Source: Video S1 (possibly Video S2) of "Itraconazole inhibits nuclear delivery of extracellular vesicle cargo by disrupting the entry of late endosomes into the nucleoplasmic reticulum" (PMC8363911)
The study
The authors ask how cargo of extracellular vesicles taken up by a cell reaches its nucleus, and test whether the antifungal drug itraconazole (ICZ) or related compounds affect this route. Late endosomes, which carry endocytosed vesicles, are followed relative to the nuclear envelope and its inward folds (nuclear envelope invaginations).

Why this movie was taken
It belongs to a live-imaging set comparing cells treated for 5 h with solvent (DMSO), 10 µM ICZ or 10 µM hydroxy-ICZ. The file is not labelled; it is most likely the DMSO control, but the treatment is unsure. A human SW480 colon cancer cell expresses ER-GFP (green: peripheral ER and nuclear envelope, including invaginations) and Rab7-RFP (red: late endosomes). Single panel, one optical section (0.2 µm), one frame every 20 s; the printed clock runs from 00:00 to 04:40 (min:s). Scale bar probably 5 µm, as in the matching figure.

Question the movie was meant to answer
Where are late endosomes relative to the nuclear envelope and its invaginations, and do they move over about 5 min?

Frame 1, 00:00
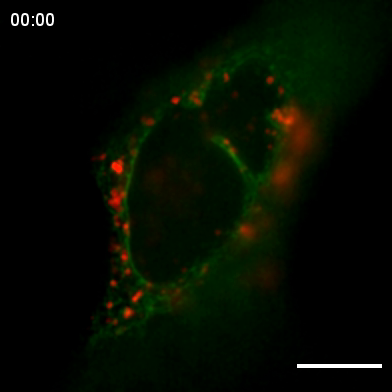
Rab7-positive late endosomes, which carry endocytosed cargo including vesicle contents, crowd the narrow cytoplasm around the nucleus of this SW480 cell. ER-GFP outlines the nuclear envelope because the outer nuclear membrane is continuous with the ER, and the nucleoplasm stays dark. The envelope folds deeply inward: one sheet-like arm runs between a large and a smaller nuclear lobe, and a shorter notch faces it from the opposite side. Such folds bring cytoplasm, and any organelle that enters, deep into the nuclear territory.

Late endosomes normally shuttle on microtubules by dynein and kinesin, and pause at ER contacts. Earlier work proposed that VAP-A on the outer nuclear membrane, ORP3 and Rab7 hold them in invaginations, so that vesicle cargo can pass to the nucleus. The experiment asks whether itraconazole-type drugs disturb this arrangement; this cell is probably the solvent control.

At the start, several endosomes abut the envelope, a few lie along the long fold, and others sit in the notch. Small puncta within the smaller lobe's outline may occupy folds cut crosswise, or lie above or below the nucleus. Proximity in one section cannot prove tethering; persistence over the next minutes will be more informative.

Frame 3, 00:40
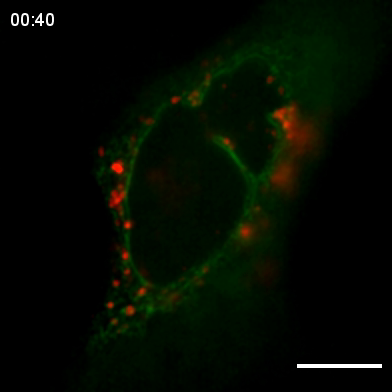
Most late endosomes hold their places beside the nuclear envelope over these 40 s, making short local movements rather than long microtubule runs. The group in the notch persists, and a Rab7-positive endosome stays near the inner end of the long fold while the signal farther along it weakens. One endosome beside the larger lobe remains against the envelope. Such confinement fits tethering, but crowding or brief motor pauses could produce it too.

Endosomes in the roomier cytoplasm away from the fold are more restless: an elongated one below the larger lobe becomes rounder and shifts about 0.4 µm toward the envelope, if the bar is 5 µm. It may be turning, or its cargo membrane may be changing shape.

Several puncta within the nuclear outline fade as the ER-GFP rim sharpens, so a slight focus change is likely. This favours endosomes above or below the nucleus over ones in crosswise folds, and makes their loss, and the weakening along the fold, poor evidence of departure.

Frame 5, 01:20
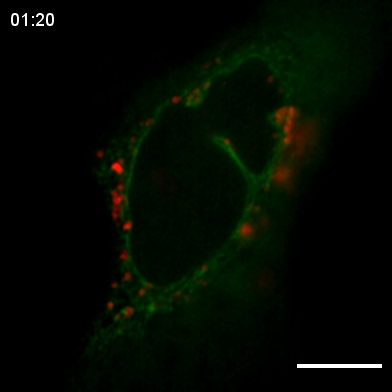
The late endosomes already inside the nuclear folds stay where they were, while another closes in on the notch. The Rab7-positive endosome near the inner end of the long fold has not measurably moved in 40 s, and the notch still holds its small group. On the smaller lobe's side of the notch, two spots along the envelope at 00:40 give way to a single brighter one by 01:00, on the notch's lip, and it is still there at 01:20. The outer spot has probably slid about 0.4 µm inward (5 µm bar), although it may have faded as its neighbour came into the section. The fold keeps its shape, so the inner endosomes are held relative to a steady envelope, whether by a VAP-A–ORP3–Rab7 tether or simply by a narrow space.

Beside the larger lobe, a compact cluster holds until 01:00, then loosens within 20 s into a row running along the envelope. The endosomes probably slide past one another in short motor-driven steps, since no one of them makes a long run.

The blurred Rab7 signal within the larger lobe's outline keeps fading, through bleaching or focus, so it is no evidence of endosomes leaving.

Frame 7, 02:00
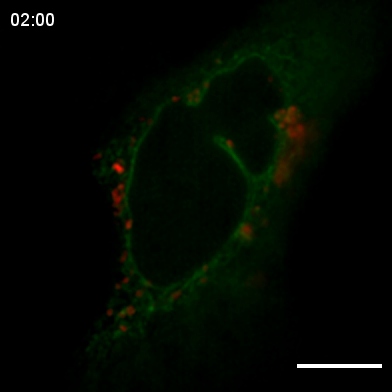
The folds still hold their late endosomes after two minutes, though not rigidly. The Rab7-positive spot near the inner end of the long fold weakens at 01:40, then returns about 0.15 µm farther along the fold, if the bar is 5 µm. It is probably one endosome wobbling in depth within the fold, although a neighbour could have replaced it. The notch keeps its group while the fold holds its shape, so a flexible tether or simple confinement fits better than rigid anchoring.

Endosomes outside the folds are more mobile. Below the larger lobe, one appears to move about 0.7 µm away from the nucleus in 20 s, then about 0.3 µm back, as expected when dynein and kinesin compete. Another becomes distinct nearby, having travelled or risen into the section. Beside the smaller lobe, the crowded row gathers into rounded, separate endosomes as nearby blurred signal redistributes; with the envelope similarly sharp, local rearrangement, partly in depth, is likelier than whole-cell refocusing.

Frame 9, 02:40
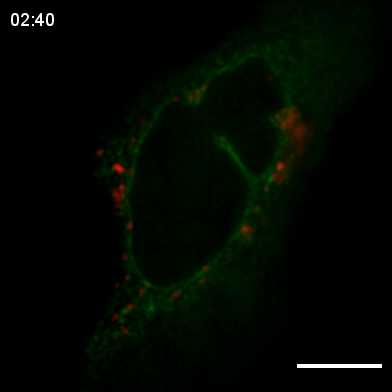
The notch now gains an endosome at its edge, while the long fold gives weaker evidence of a lasting hold. The Rab7-positive endosome that has waited on the notch's lip since 01:00 shifts about 0.25 µm inward (5 µm bar) between 02:20 and 02:40 and comes up against the group inside. The Rab7 signal in the notch rises slightly while most endosomes elsewhere dim, so this looks like entry rather than a focus change, although the force behind it, motor or tether, is not visible.

The long fold's Rab7 spot dims by 02:20 and remains only a faint punctum at 02:40, about 0.4 µm closer to the fold's inner end. The same endosome may be sliding along the fold while leaving the section, or a second may have been exposed as the first left. The fold stays sharp, so whole-cell refocusing is a less likely cause.

Several endosomes against the larger lobe barely move, so restrained motion is not unique to folds. In the open cytoplasm farther out, one apparently travels about 0.8 µm outward by 02:20, then a similar distance back on a different path, if it is one organelle; this suggests opposing motors or track switching. Beside the smaller lobe, a distinct endosome emerges from blurred signal, probably by moving into the section.

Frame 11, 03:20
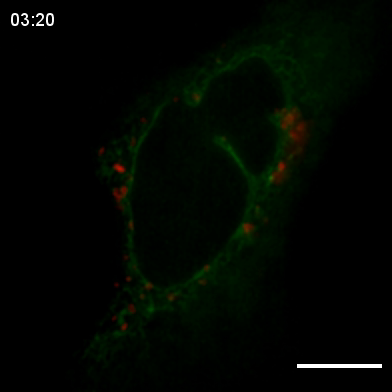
The notch takes in one more late endosome and then, within 20 s, loses most of its group from the section, so its hold looks less durable than I suggested at 02:40. By 03:00 the endosome from the lip has left its place and the group inside is drawn together. By 03:20 a single Rab7-positive spot remains inside a clearly ER-GFP-lined pocket. The notch's total Rab7 signal more than halves, so merging of the group alone cannot explain it; most endosome clusters elsewhere change far less, so bleaching cannot either. The others may have left along the fold or shifted above or below the section. The peripheral ER mesh around the smaller lobe also looks different, so a slight local focus change could contribute. The long fold keeps its shape and a faint punctum at its inner end, so that endosome lingers.

Contact with the outer envelope also varies. Beside the larger lobe, an endosome stretches along the envelope at 03:00 and is compact again by 03:20 without leaving it, so the stretching is a passing change of shape, or two neighbours briefly in line. At the lower pole, Rab7 signal strengthens on the envelope as a neighbouring spot fades, possibly one endosome moving in by about 0.5 µm (5 µm bar), although two could be swapping depth.

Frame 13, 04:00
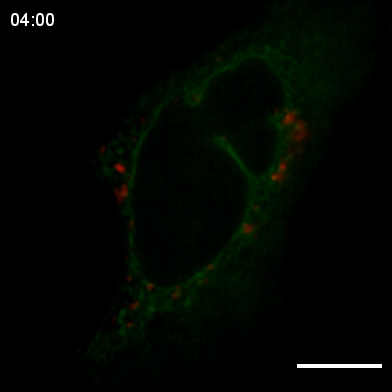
The two nuclear folds keep one Rab7-positive endosome each, so their hold looks selective or partial rather than absent. The last endosome in the notch stays in its ER-GFP-lined pocket but is dimmer by 04:00, and the faint punctum at the inner end of the long fold does not move. None of the endosomes lost from the notch by 03:20 reappears there, which fits departure but does not exclude a lasting depth shift.

Along the outer envelope, the endosome at the lower pole and the larger one nearer the fold's mouth also stay put, so retention is still not unique to folds. Near that pole, a second punctum appears by 03:40; by 04:00 the pair is replaced by one elongated signal reaching toward the envelope. Two endosomes may have met, or one changed shape; docking and fusion cannot be distinguished here. Farther from the nucleus, small endosomes shift by about 0.3 µm (5 µm bar) or vanish from the section, consistent with looser, motor-driven movement.

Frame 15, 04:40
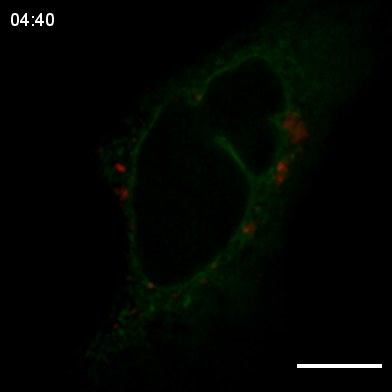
The nuclear folds still shelter Rab7-positive endosomes at the end, but few. The one left in the notch is distinct again after its dimming at 04:00 and has shifted only about 0.1 µm (5 µm bar), so that dimming was probably a depth wobble rather than departure. The punctum at the inner end of the long fold fades in place until barely detectable; bleaching or depth drift could explain this.

Contact with the outer envelope proves dynamic too. One endosome below the larger lobe slides about 0.3 µm along the envelope by 04:20, then stops, while that at the lower pole stays put. The elongated signal nearby rounds up and pulls back from the envelope, making stable docking at 04:00 less likely. Beside the smaller lobe, two bodies blend into one dimmer mass, through clustering or refocusing.

Over nearly five minutes, late endosomes stay largely perinuclear with local motion. Loose tethering or confinement fits; cargo transfer is not shown.

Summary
Late endosomes carry endocytosed cargo, and in this SW480 cell many stay close to the nucleus. Microtubule motors and membrane contacts normally set their positions; other work proposes that VAP-A, ORP3 and Rab7 dock them in nuclear envelope folds (PMC12224920), but none of these interactions is tested here. ER-GFP shows a long fold and an opposing notch that keep their shape from 00:00 to 04:40. At 00:00 several Rab7-positive endosomes lie along the fold and others fill the notch. By 01:20 the fold shows mainly one, near its inner end; it is faint by 02:40 and barely detectable by 04:40. The notch keeps a group until 03:00 and gains an endosome that waits on its lip from 01:00 and joins the group between 02:40 and 03:00; only one remains in the section from 03:20 onward. Outside the folds, some endosomes stay against the envelope, while others slide along it, rearrange in clusters or make apparent excursions below one micrometre (5 µm bar assumed). Displayed Rab7 signal in the main clusters falls about five- to tenfold, so bleaching and depth changes limit claims of departure, although the notch's loss within 20 s is too abrupt for bleaching.

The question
The movie answers this partly. The position is clear: late endosomes lie mostly in perinuclear cytoplasm, some against the outer envelope and a few inside folds (00:00, 01:20, 02:40). They do move, but mostly locally. One probably enters the notch (02:20 to 03:00), just before the group there shrinks (03:00 to 03:20). Endosomes in the notch and at the larger lobe's lower pole persist, whereas clusters rearrange. One section every 20 s cannot follow individual endosomes reliably or separate exit from a change in depth. Restrained movement occurs outside folds too, so specific tethering is not shown. Neither a drug effect nor cargo transfer can be judged from one cell of uncertain treatment. Itraconazole, but not hydroxy-itraconazole, is reported to block Rab7 binding to VAP-A and ORP3 (PMC10415338), so endosomes inside folds would fit a solvent control or a hydroxy-itraconazole cell equally well.

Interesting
First, a small inward point of the smaller lobe's envelope lies beside a large Rab7 cluster from 00:00 to 04:40. Endosomes or their microtubules may press on the envelope, or a fold may begin there; in HIV-1-infected cells, virus-carrying late endosomes are reported to promote such folds (PMC10415338). The association is fairly clear; its cause is a guess. Z-stacks, centrosome and microtubule labels, and nocodazole could test it.

Second, the long fold is widened at its inner end, where an endosome lingers: about 0.6 µm across against 0.3 µm midway (5 µm bar assumed). Local width could trap organelles without a dedicated tether. I am fairly sure of the shape, which an oblique cut could exaggerate, but unsure of the trapping. Correlative electron microscopy and tracking of inert particles or other organelles would help.

Third, the long fold and notch face each other across the nucleus, separated by roughly 2 µm (5 µm bar assumed), with a faint ER-GFP ridge between their tips. They could be parts of one groove between lobes rather than separate invaginations. One section makes this uncertain; three-dimensional envelope imaging with lamin staining could decide.

